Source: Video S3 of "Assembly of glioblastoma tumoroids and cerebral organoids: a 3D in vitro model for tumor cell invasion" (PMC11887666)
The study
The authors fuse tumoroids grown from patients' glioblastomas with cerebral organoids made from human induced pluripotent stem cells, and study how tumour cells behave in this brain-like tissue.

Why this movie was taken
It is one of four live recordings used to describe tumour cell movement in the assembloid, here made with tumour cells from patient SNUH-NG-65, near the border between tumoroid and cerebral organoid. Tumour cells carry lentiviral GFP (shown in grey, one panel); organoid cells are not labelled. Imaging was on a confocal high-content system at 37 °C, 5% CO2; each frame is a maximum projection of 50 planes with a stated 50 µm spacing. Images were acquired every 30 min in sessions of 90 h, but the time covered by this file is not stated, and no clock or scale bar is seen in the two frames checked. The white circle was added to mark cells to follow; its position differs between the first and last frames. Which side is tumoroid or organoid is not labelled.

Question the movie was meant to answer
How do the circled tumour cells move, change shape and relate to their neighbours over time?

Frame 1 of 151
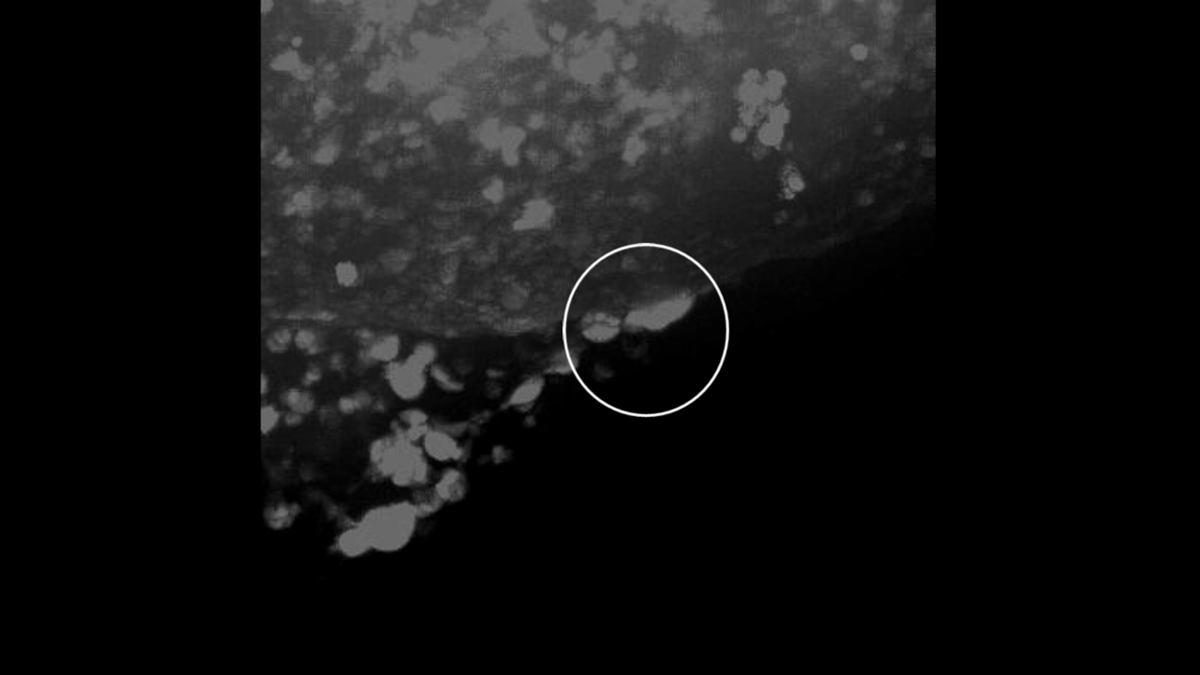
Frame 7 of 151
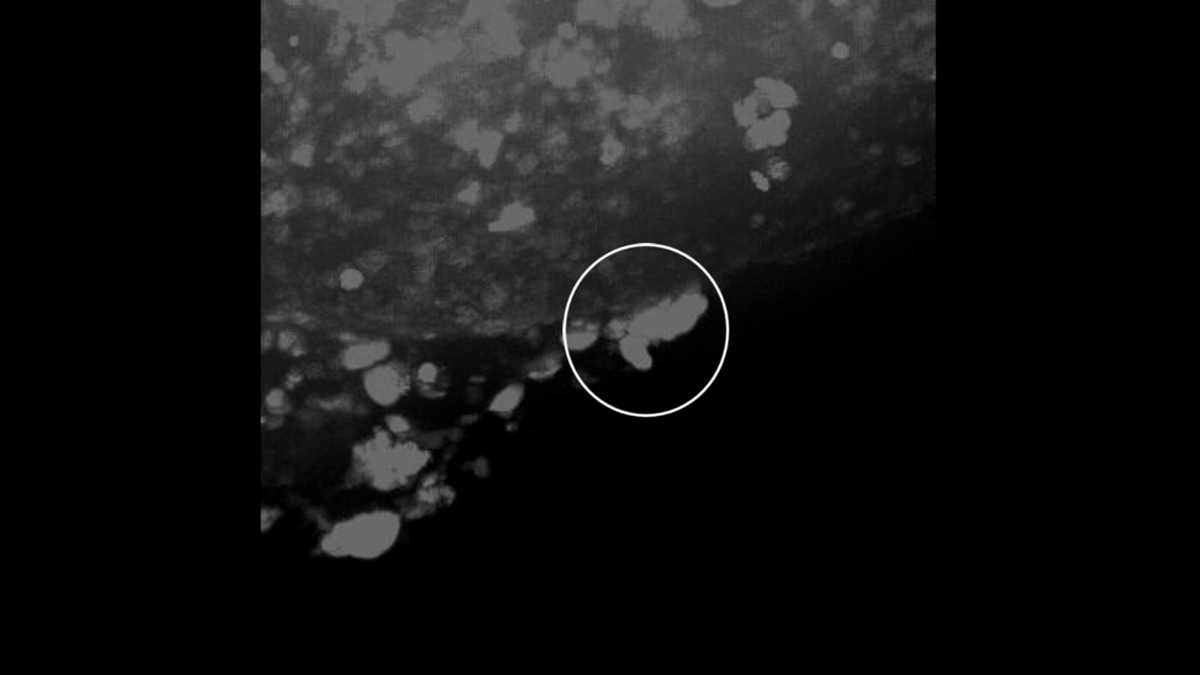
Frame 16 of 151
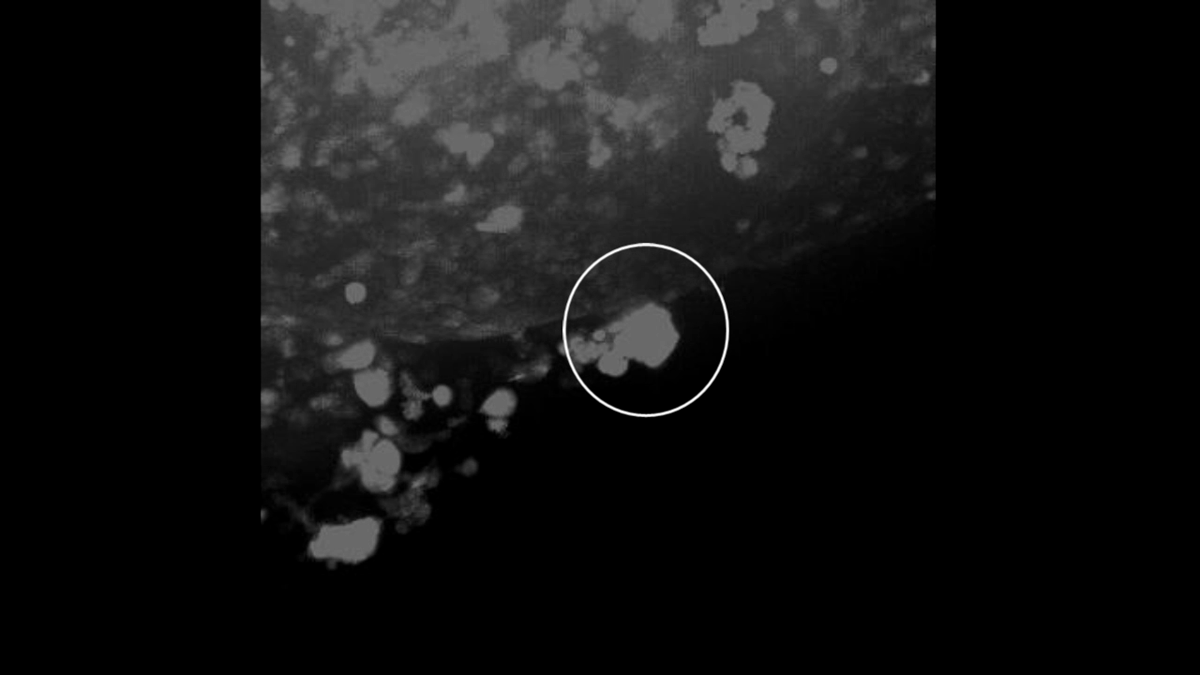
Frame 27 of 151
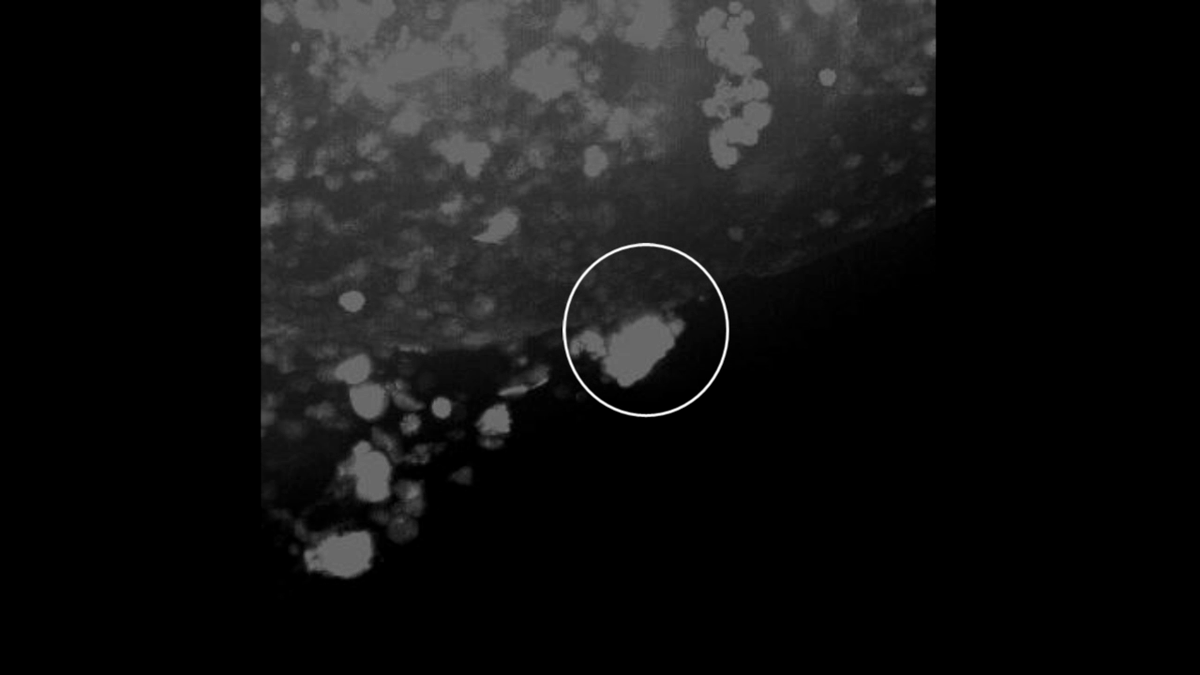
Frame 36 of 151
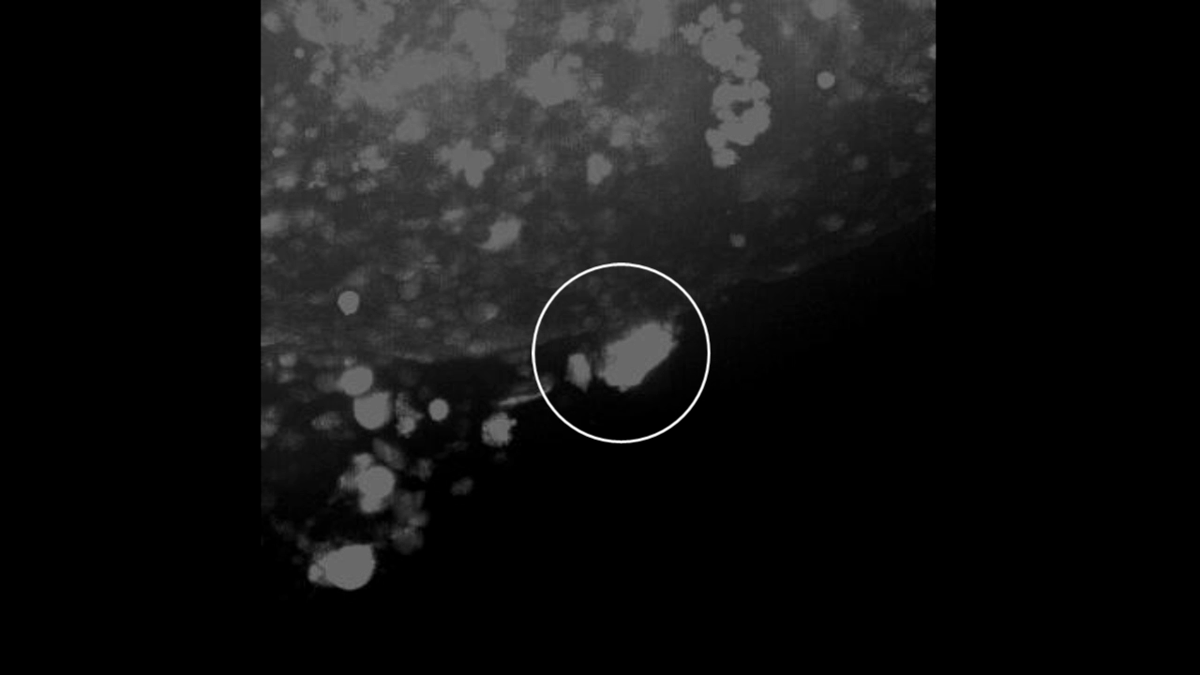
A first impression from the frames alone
Stretched cell abruptly becomes a far larger lobed mass and never returns to its original size. Seen: the cell is a slim spindle through frame 5, is bulky with a side lobe by frame 7 and strongly lobed by frame 9. The large bright outline persists to frame 151. Its smaller neighbour is still separate at this time, so it cannot supply the increase. Inference: hidden or small cells joined, an unseen part rose into the imaged depth, or the cell swelled, fused or engulfed material. One-step spreading alone poorly explains a gain that is kept after rounding.

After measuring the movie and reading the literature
Slim tumour object becomes a larger lobed mass
In one of one such event, a slim bright tumour object at the edge of a brain organoid pushed out rounded lobes and covered about 2.6 times its former area within four frames; its real volume cannot be read from this film, and a small group of cells coming into view, rather than one cell growing, is the likelier but untested cause.

What cannot be tested comes first: this film has no depth, no nuclei and clipped GFP, so volume, cell number and cause are all inference.

The change itself is seen. The circled object on the organoid rim is a steady spindle for five frames, then widens over four: 1343 px at frame 5, 2137, 3136, 3456 and 3507 px at frame 9. The gain is 2.0-2.7x at every threshold. Of 20 objects that could be followed one-to-one through the same frames, this one alone more than doubled; one other gained 1.7x, four shrank below 0.75x, and eight merged and could not be scored. No repeated or spliced frame was found. The object stays above its starting size in 143 of 143 later frames (minimum 2151, end 2627 px), though it loses about a third of its peak.

What rose is projected area. Planes are stated to be 50 um apart, wider than the spindle (about 17 um by my reading of the Fig. 2C bar), and about half of the object's pixels are clipped. Rounded lobes come out one after another, one on a neck, while the rear neighbour is still separate. Later the object becomes a smooth ball with a tail, with a dark gap from the tissue. The authors call it a multicellular cluster and show it slim at 0 h and bulky at 15 h, without comment on the jump in the passages read.

I favour a small cluster, on edge and partly hidden, that unfolded into view and compacted, but at about 55%, lower than I first judged. My test of lobe size did not clearly support it: lobes are 27-31 px, near the one body that left another mass (25 px), yet wider than the six isolated round objects at frame 5 (15.9-21.5 px). Entry from depth is the main rival (about 28%): the tissue slid fastest in these frames and the object's edge glow fell. That glow test is weak, as one of three other rim objects also fell. Swelling, fusion, engulfment and division have no direct support.

The first reader's list, which included hidden cells and depth, is thus partly supported; the wording of one cell is not. Blebbing during rounding at near-constant volume is known for single cells and compact glioblastoma clusters on organoids are reported. This is one event in one film, with 0 of 3 clear matches by eye in the other movies. Original stacks with unclipped GFP and a nuclear label would settle it.

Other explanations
1) Cells entering from another depth as the main cause, about 28%. For: planes are stated 50 um apart, more than the roughly 17 um spindle width; the tissue slid about 17 px left in f1-f8, then slowed; dark-side glow beside the object fell from 23-25 (f1-f5) to 9-17 (f8-f9). Against: 1 of 20 scorable objects doubled; lobes move outward progressively. The glow test is not specific: 1 of 3 other rim objects (the lower-left mass) also fell at f8-f9, 2 of 3 did not. 2) One cell becoming wider at constant volume, from spindle to blebbing form (known process), about 8%: clipping hides any dilution; the size of the final body argues against it. 3) True swelling of one cell, about 3%: lobed not smooth, later shrinks. 4) Fusion or engulfment, about 4%: the visible neighbour is separate to f11; hidden partners not excluded. 5) Proliferation, about 1%: too fast. 6) Display, segmentation or splice artefact, about 1%: tested and not found.

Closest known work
Nearest opened: PMC11887666 (source), same object, shown as multicellular cluster invasion. What is left as new is only the timing and size of the jump (four frames, 2.6x) and its persistence. PMC4807848 (opened, passages): rounding in about 30-60 s at near-constant volume with excess surface in bleb-like protrusions; single detached cells, no lasting enlarged outline described there. PMC13542853 (opened, passages): glioblastoma cells form compact clusters on the organoid surface by aggregation; no single abrupt event in passages read. PMC5602046 (opened, passages): glioma collective strands and sheets at interfaces; no such event in passages read. PMC11820107 (opened, passages): 2D views alone can overestimate spheroid size and volume. PMC13286362 (opened, passages): review of amoeboid and bleb-forming cancer cells. PMC9957731 (search abstract only): giant cancer cells.

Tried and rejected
Focus or display change over the field: rejected, 1 of 20 objects doubled. Threshold effect: rejected. Repeated or spliced frames: none. Merger with visible neighbour: rejected for f5-f11, but inflates f13 and f16. Lobes equal to single cells: not upheld; 27-31 px against 25 px for one detached body and 15.9-21.5 px for 6 isolated round objects. Edge glow as a focus or brightness proxy: inconclusive; 1 of 3 control objects also fell. Integrated GFP: impossible because of clipping. Cell count by distance peaks: only 1-3 bodies found. The tenfold gain at f40-41 in the scan is a neighbour merging.

